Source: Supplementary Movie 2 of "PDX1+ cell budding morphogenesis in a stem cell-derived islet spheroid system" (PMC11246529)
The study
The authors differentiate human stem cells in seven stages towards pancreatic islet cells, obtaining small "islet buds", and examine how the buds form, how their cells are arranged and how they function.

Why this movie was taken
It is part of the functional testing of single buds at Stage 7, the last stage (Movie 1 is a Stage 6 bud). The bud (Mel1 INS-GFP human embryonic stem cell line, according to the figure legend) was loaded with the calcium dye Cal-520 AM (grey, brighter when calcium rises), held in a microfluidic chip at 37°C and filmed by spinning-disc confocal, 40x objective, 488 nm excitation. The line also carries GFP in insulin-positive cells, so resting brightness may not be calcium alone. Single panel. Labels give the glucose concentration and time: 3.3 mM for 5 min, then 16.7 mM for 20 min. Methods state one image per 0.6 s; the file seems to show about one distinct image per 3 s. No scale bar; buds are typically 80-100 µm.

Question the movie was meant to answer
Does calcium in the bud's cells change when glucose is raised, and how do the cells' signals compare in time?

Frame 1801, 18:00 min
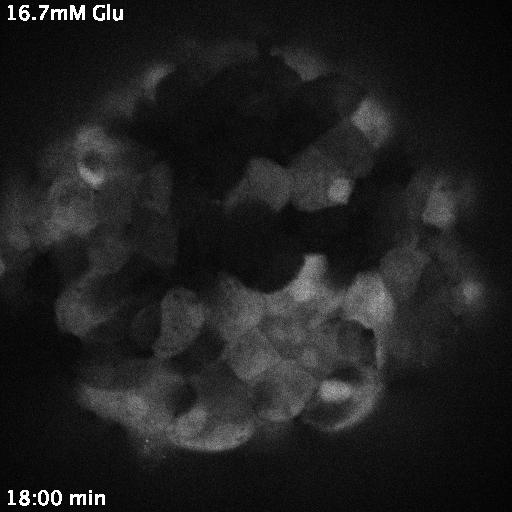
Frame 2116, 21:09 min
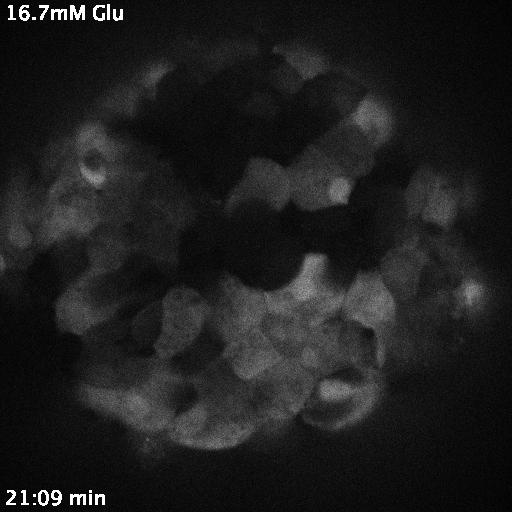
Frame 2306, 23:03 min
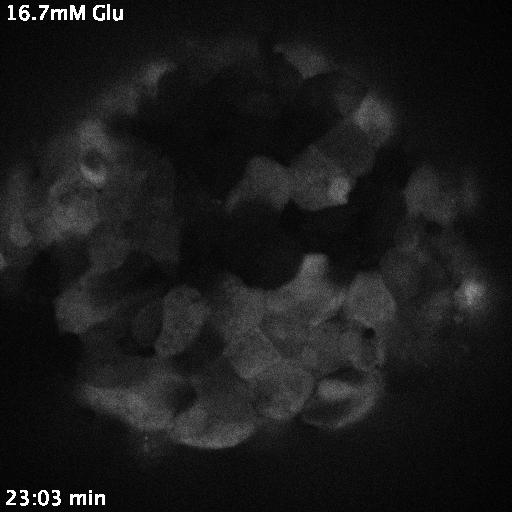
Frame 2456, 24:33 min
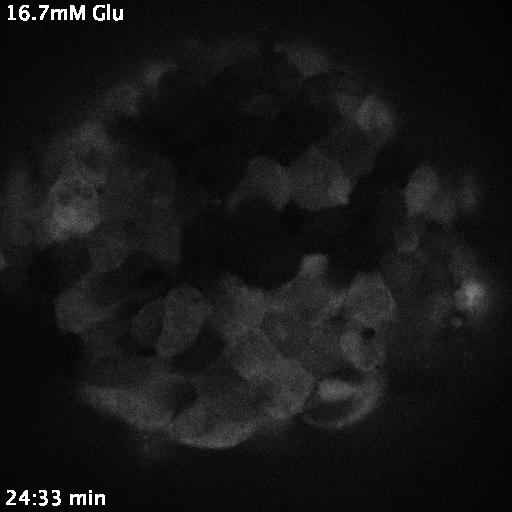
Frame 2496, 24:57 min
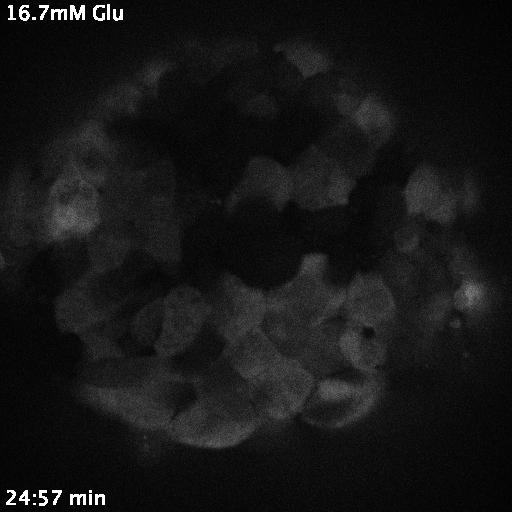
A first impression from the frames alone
The glucose plateau collapses to about resting level while the label still reads 16.7 mM. Seen: after about 17 min of elevated calcium, the sheet falls from about 22:45 and is near its 3.3 mM brightness by 24:15-24:33. Left, lower-rim and right-edge cells fall first, the pair and the large left-hand cell last. The far-right cell stays bright and one upper-left rim cell brightens, so bleaching or a loss of illumination alone does not explain it. Known: mature beta cells usually keep calcium raised or oscillating while glucose stays high. Inference: a coordinated exit could reflect loss of metabolic drive, channel inactivation, inhibition by other hormone cells, the trough of a very slow oscillation, or an early solution change. If it is intrinsic, it is a functional limit of these buds, or a slow cycle that the 20 min window cuts off.

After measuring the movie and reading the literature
Calcium falls back before high glucose labelling ends
After about 17 minutes of raised calcium in high glucose, most responding cells of one lab-grown islet bud dimmed towards resting brightness within about two minutes; the paper's own graph appears to show this fall without discussing it, and its cause is untested.

The cause of this fall cannot be tested here: there is no glucose tracer, no GFP or structural reference, no KCl step and no recording after 24:57. What follows is one event in one bud.

Beta cells usually keep calcium raised or oscillating while glucose stays high (established knowledge). In this Stage 7 bud, 16 of 21 cell ROIs dim by more than 15% in the last two and a half minutes, and 13 of those 16 end within 20% of their own resting brightness. Five barely fall or rise. Across finer blocks 90% fall, but only 57% end near rest. The fall exceeds the earlier trend: 34.5 grey levels measured against 44.4 predicted, rest 31.1. Flicker vanishes in the central sheet but persists in the lobed and lower-left ROIs.

'Plateau' and 'collapse' need qualifying. The signal had been declining by 2.6% a minute, and four lower ROIs had already lost at least 70% of their response. Lower and right cells leave first, the pair and large left cell last, which corrects the first reader's order.

An optical fault is unlikely as the main cause. Frames do not repeat, drift is under half a pixel, cells fall at different times and two ROIs brighten. However, halo, cavity and non-responding areas also dim by 14-25%, so scattered light or bleaching contributes and a return of calcium to true rest is not shown.

An intrinsic end or pause of the response is my preferred inference, at 50%. The authors call the buds immature, and responder buds release insulin only briefly in high glucose. Against this, that insulin fades several minutes earlier than calcium does here, and this bud's class is unknown. An early loss of glucose remains a serious rival, at 30%: mouse islets switch off similarly after washout, and one of four cells silenced in high glucose fires again at the end, while three stay quiet. A slow cycle cannot be excluded. An apparent first-on, last-off order disappeared after correcting for position. The Stage 6 movie cannot test repetition.

The paper's Fig. 3e, by eye, already plots the event, with an elbow near 23 min and a lone rising trace; the text speaks only of synchrony. The nearest other work is mouse slices with silent gaps before or at stimulus withdrawal. Nothing in the trace is new; only an untested reading of it is.

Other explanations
1) Early solution change or flow failure, 30%. For: only the overlay says 16.7 mM; mouse islets switch off in this way after glucose is lowered (median spread 18 s, last about 45 s after first; PMC3554663); of 4 cells active at 3.3 mM and quiet at 20-22.5 min, one, (244,60), fires again after 22.8 min (0.41 to 2.6), and (365,345) brightens slowly. Against: the other 3 of 4 stay quiet by the same measure, though 2 min may be too short to resume; in the mouse example the first cell turned off 256 s after washout, which would put a glucose loss here near 18.7 min. Not excluded.
2) Trough of a very slow oscillation, 20%. For: the movie stops at 24:57 before any recovery could be seen. Against: no earlier cycle in 20 min.
3) Light damage or cell decline, 12%. For: 25 min of laser; a far-right spot climbs for minutes. Against: outlines stay intact.
4) Bleaching, dye leak, focus or illumination as main cause, 8%. For: 2.6%/min slope; halo and non-responders dim 14-25%; contrast falls from 0.155 to 0.143. Against: a kink, cell-specific times, two ROIs rising 5%. Bleaching also means that equal brightness is not proof of equal calcium.
5) Inhibition by delta or alpha cells: included in the intrinsic share; no cell identities, untestable.

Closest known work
Nearest: PMC11246529 (source, opened): plots the same event without comment. PMC3554663 (opened, passages): mouse beta cells deactivate in groups within tens of seconds; same shape, but after glucose is lowered. PMC8988149 (opened, passages): at 7-10 mM some mouse cells had a period of no activity preceding or coinciding with stimulus withdrawal; nearest to stopping while glucose is on, but mouse and lower glucose. PMC11537337 (opened, passages): hysteresis of activation and deactivation on glucose ramps. PMC9428245 (opened, passages): iPSC Stage 7 aggregates with weak glucose-induced calcium; no mid-stimulus collapse in the passages read. PMC5573301 (opened, passages): 4-5 min slow oscillations in mouse, far shorter than 17 min. PMC4390334 (opened, passages): dip at buffer change, as here, not the collapse. PMC11350089 (opened, passages) and PMC9287162 (opened, only one Methods passage returned): no matching description seen, weak evidence of absence. Left as new: nothing in the trace; only the unstated and untested reading that this bud's response is self-limited.

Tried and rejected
First on, last off (a threshold signature): raw rho -0.45 (n=33 regions) and -0.40 (n=46), not significant over 14 ROIs (-0.34, p=0.24), and gone after removing x and y position (partial r 0.06 and -0.03); the block-level p in a check is pseudo-replicated. Loss of synchrony: correlation of fast residuals falls from 0.26 to 0.07, but it is 0.37 at rest and the end window is 1 min, so it is not evidence of a coordinated exit. Low-glucose-active cells as a glucose sensor: 1 of 4 resumes, not decisive. Stage 6 movie as repeat: too short and different. One segmentation failed. Searches for calcium collapse in stem-cell islets in high glucose found none, on titles and abstracts only.

